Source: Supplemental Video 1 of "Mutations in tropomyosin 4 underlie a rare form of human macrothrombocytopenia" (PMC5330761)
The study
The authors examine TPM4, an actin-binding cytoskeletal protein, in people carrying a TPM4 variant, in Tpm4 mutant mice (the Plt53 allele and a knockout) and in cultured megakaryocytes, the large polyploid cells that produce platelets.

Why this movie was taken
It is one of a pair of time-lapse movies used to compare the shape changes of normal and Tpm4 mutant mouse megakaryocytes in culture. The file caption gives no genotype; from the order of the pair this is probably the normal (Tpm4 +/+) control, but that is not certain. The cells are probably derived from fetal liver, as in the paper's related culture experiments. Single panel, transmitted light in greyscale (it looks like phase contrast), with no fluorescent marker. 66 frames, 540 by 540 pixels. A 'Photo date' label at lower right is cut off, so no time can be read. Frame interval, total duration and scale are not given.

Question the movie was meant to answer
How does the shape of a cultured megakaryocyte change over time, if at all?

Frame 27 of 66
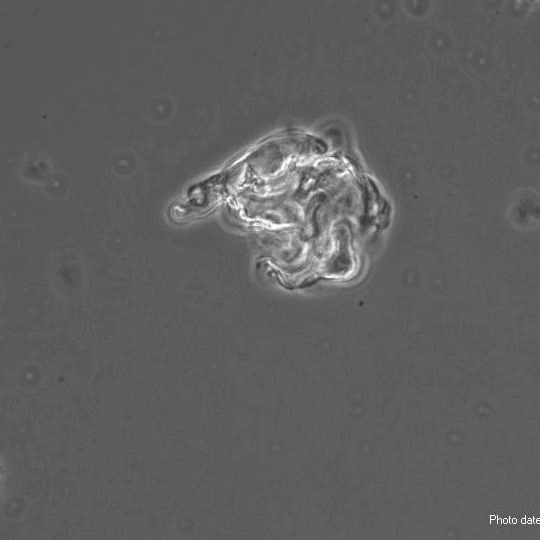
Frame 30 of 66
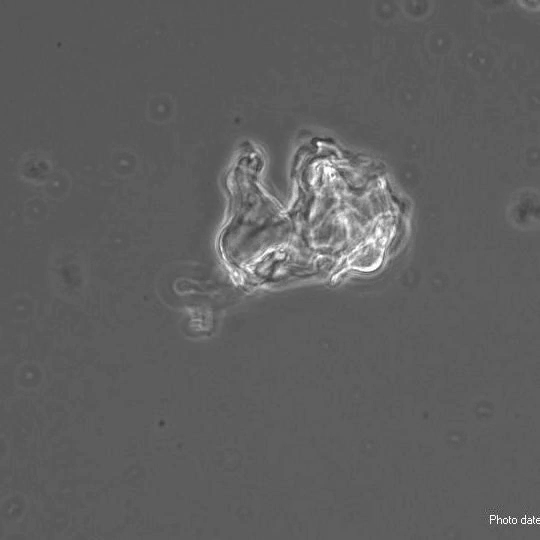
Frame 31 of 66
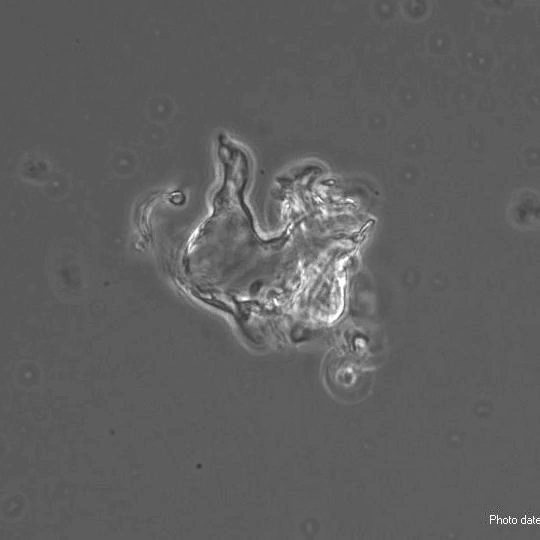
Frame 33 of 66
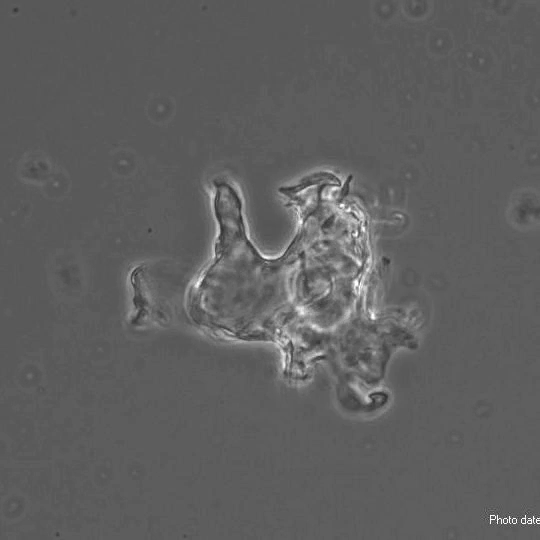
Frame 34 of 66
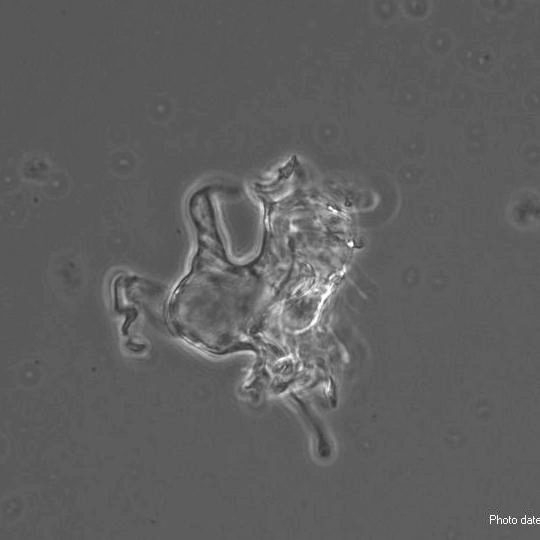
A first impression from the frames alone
One compartment may persist from pocket to pouch and unfold last. The notes treat the bright-rimmed pocket (27-42), granular lobe (about 46-54), nested lobe (56-62) and open pouch (64-66) as separate structures. In sequence they lie on the same side of the body and succeed one another: the pocket-bearing lobe becomes a rounded extension at 45-47, a dense lobe by 49-51, then a stack of nested contours, then a pouch. Inference: this may be a single long-lived compartment that repeatedly compacts and opens while the rest becomes processes. It could be a held-back part of the membrane reserve or the region around the nucleus. This would mean the reserve is not spent evenly.

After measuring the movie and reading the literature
Unspent lump of platelet-making cell is probably its nucleus
In the one platelet-producing mouse cell filmed, a rounded lump on the lower right side can be followed, with some gaps bridged by eye, to the end of the movie; it is most likely the leftover cell body around the nucleus, and its apparent closing and opening may be no more than the lump turning over.

What could not be tested comes first. The movie shows one cell, has no DNA or membrane dye and ends while the lump is still present. So 'unfolds last', and what the lump contains, are open. The second movie cannot help: 0 of 2 cells form branched proplatelets in the frames viewed.

What is seen. As the cell unravels into proplatelets, a bright-rimmed pocket, a granular lobe, a nested lobe and a pouch follow each other on its lower right side. From frame 44 on they behave mostly as one body. Matching a patch forward and back returned to its start in 18 of 22 links, against 22 of 88 patches taken elsewhere in the cell. Before frame 44 the figure is 14 of 18 against 36 of 72, a weaker contrast. Against this, image similarity beat all controls in only 13 of 40 links, eight links failed the return test, and the last change, 63-64, failed at every patch size and is accepted by eye. The pocket-to-lobe step at 42-44 lands within 2-5 px at some patch sizes but fails at others. It is probable, not shown.

The compact-and-open reading is uncertain. Between frames 55 and 56 the short axis falls from 58 to 42 px while the long axis goes from 80 to 74 px, and the dark granular interior turns bright. Turning a flattened body on edge would do this. At 64-66, however, the long axis grows to 86-92 px and a thin sheet appears, which turning alone does not predict, so some real opening is possible.

The likeliest identity is the leftover cell body around the nucleus. This is inferred from the paper's stained cells: by my eye the nucleus lies in a lobe at one end or side in 7 of 8 cells with extended processes, only two of them +/+ (Figs 8F, 9C, Supplemental Fig 9B). Fig 9C +/+ is very like the late movie. Fig 9C Plt53/Plt53 is the exception. The videos are cited in the text only for branching.

The nearest opened paper, PMC12507435, states that a nucleus with a thin rim of cytoplasm remains after platelet release; PMC6211653 shows a mostly nuclear remainder in vivo. What is left is a live view in one cell. Uneven spending in this ordinary sense is known. A held-back non-nuclear reserve stands at about 10%. A live DNA dye with a membrane dye in a z-stack would decide.

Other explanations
1. Held-back, non-nuclear membrane reserve that unfolds late (about 10-15%). For: nested lines at 56-63; longer and wider pouch at 64-66. Against: the nested look comes and goes in single frames; no membrane marker exists to support it.
2. Succession of different cytoplasm, the pocket dispersing at 43 and the lobe arising beside it (about 30% for this link). For: NCC at 43-44 is below all five controls in a check (0.59 against 0.68-0.80), failures at the largest patch forward and at the smallest for 42-43 backward; a ringed dome lies beside the lobe at 44-48. Against: 43-44 closes to 2 px, the stub seems to move along, and the dome already lies above the pocket at 41-43. Tracing the ring back gave no consistent path, which does not exclude it.
3. Phase halo or focus change as the whole cause of pocket and nested contours (about 10%); it very likely adds to the bright rims. Against: the body is displaced as a unit by about 65 px at 56-57.
4. Nucleus elsewhere, for example in the smooth left body at 31-38 (about 20%). Only a DNA dye would settle it; Fig 9C Plt53/Plt53 shows a nucleus need not be at the edge.

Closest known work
PMC12507435 (opened) is nearest: its introduction says 'the remaining cell body, composed of a nucleus surrounded by a thin rim of cytoplasm' is left after platelet release (citing Radley and Haller 1983) and calls the demarcation membrane system a membrane reservoir. Same: an unspent nuclear body. Differs: bone marrow, no live tracking of one lobe. Left as new: only a live, unlabelled view of what is probably that body changing appearance in 1 cell.
PMC6211653 (opened): electron microscopy of a megakaryocyte at the end of intravasation, almost all cytoplasm released, remainder mostly nuclear; in vivo and fixed.
PMC5330761 (source): static stained nuclear lobes.
Opened, no relevant passage for the words searched: PMC11186502, PMC8431765 (31), PMC4397066 (32), PMC6406210 (36). Not in the open collection: PMC1895279 (26), PMC1297261 (29), PMC3003309 (30), PMC2169334 (33).

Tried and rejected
Fully automatic tracking: closure failed in 8 of 40 links and NCC beat all controls in only 13 of 40. The neighbouring ring as the pocket's successor: no consistent path, not excluded. Exact duplicate or spliced frames: none. Video 2 as repeat or negative control: uninformative. Volume estimates: not attempted, no depth or scale. My earlier wording that turning explains the pattern 'without any folding' is withdrawn, because the long axis grows at 64-66.

